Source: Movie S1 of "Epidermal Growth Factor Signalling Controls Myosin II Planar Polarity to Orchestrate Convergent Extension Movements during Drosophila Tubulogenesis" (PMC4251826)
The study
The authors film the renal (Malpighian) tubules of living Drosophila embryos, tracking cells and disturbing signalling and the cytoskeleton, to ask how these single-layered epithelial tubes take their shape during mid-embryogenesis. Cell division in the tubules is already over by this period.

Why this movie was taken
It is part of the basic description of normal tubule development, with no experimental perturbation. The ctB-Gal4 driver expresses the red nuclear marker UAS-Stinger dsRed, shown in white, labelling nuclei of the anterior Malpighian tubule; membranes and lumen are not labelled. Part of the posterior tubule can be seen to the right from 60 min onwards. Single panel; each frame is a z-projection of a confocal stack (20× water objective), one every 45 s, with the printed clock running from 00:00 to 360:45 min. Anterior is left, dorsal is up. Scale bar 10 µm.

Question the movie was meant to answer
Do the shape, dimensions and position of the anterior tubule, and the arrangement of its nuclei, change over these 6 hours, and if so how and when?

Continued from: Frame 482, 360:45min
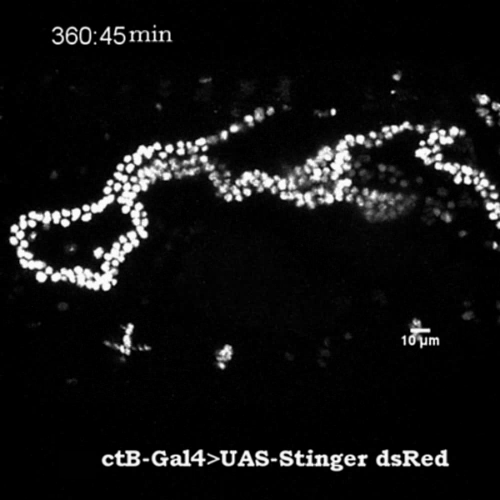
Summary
The anterior Malpighian tubule turns a short, stout epithelium into a long, thin looped tube without adding cells. Division is over, so its cells intercalate around the circumference, trading girth for length, probably with some stretching. At 00:00 the tubule is a hook about 100 µm along its arc, four or more nuclei abreast. The dorsal arm, which is distal, narrows first (by about 45–90 min) and the ventral, proximal arm follows (about 90–275 min), its narrowing spreading toward the posterior cluster. The bend advances about 175 µm anteriorly by 228:45, fastest between about 90 and 160 min, and turns ventrally from about 160 min. The distal end lags, stops, then moves again from about 233 min. Extension and the embryo's own tissue movements both contribute. Elongation nearly stops after about 275 min, with the projected tube roughly 400 µm long. From about 288 min the tubule kinks at the loop's neck, and from 301:30 abrupt embryo movements, probably muscle-driven and most frequent after about 351 min, carry it back and forth without evident rearrangement.

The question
Yes: shape, dimensions, position and nuclear arrangement all change, mostly before about 275 min. The stout hook at 00:00 is a narrow, ventrally turned hairpin by 228:45, roughly 10 µm thick, with one or two nuclei abreast in the dorsal arm and two or three in the ventral arm. By 306:00 the ventral arm is mostly two abreast; at 333:00 and 360:45 the order is similar and position changes mainly reflect embryo movement. The movie answers what changes and when clearly, but the mechanism only partly: membranes are unlabelled, and depth and overlap blur the crowded proximal regions. The authors' reconstruction of this same embryo helps: one tracked set of distal cells makes an arc about 3.5 times longer by 197 min while narrowing to one or two abreast, which points to intercalation.

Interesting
1. The distal arm narrows before the proximal arm. Rearrangement may spread from a signal at the distal end, where the tip-cell lineage makes an EGF (PMC3898071). In a companion movie with EGFR blocked, the tubule stays far shorter and its distal arm stubby, so EGF signalling matters for elongation. The timing is fairly certain; that tip cells cause the order is not. Test: track membranes and a tip-cell marker, then silence EGF only in the tip lineage.

2. The distal end almost stops from about 190 to 233 min while the bend advances, and its outer nuclei spread into single file; it then moves forward again. This stop-and-go fits tip cells gripping successive alary muscles, which in other work limits forward movement and shapes the loop (PMC3898071). Confidence is moderate for the anchor, low for tension stretching the nearby cells. Test: label alary muscles with this marker, and cut the end free by laser to measure recoil and cell shape.

3. Kinks at the loop's neck persist from about 288 min through repeated jolts. A local attachment or matrix could hold the shape, or crowding organs could. Persistence is clear, cause speculative. Test: label basement membrane and neighbouring organs, and film embryos with muscle contraction blocked.

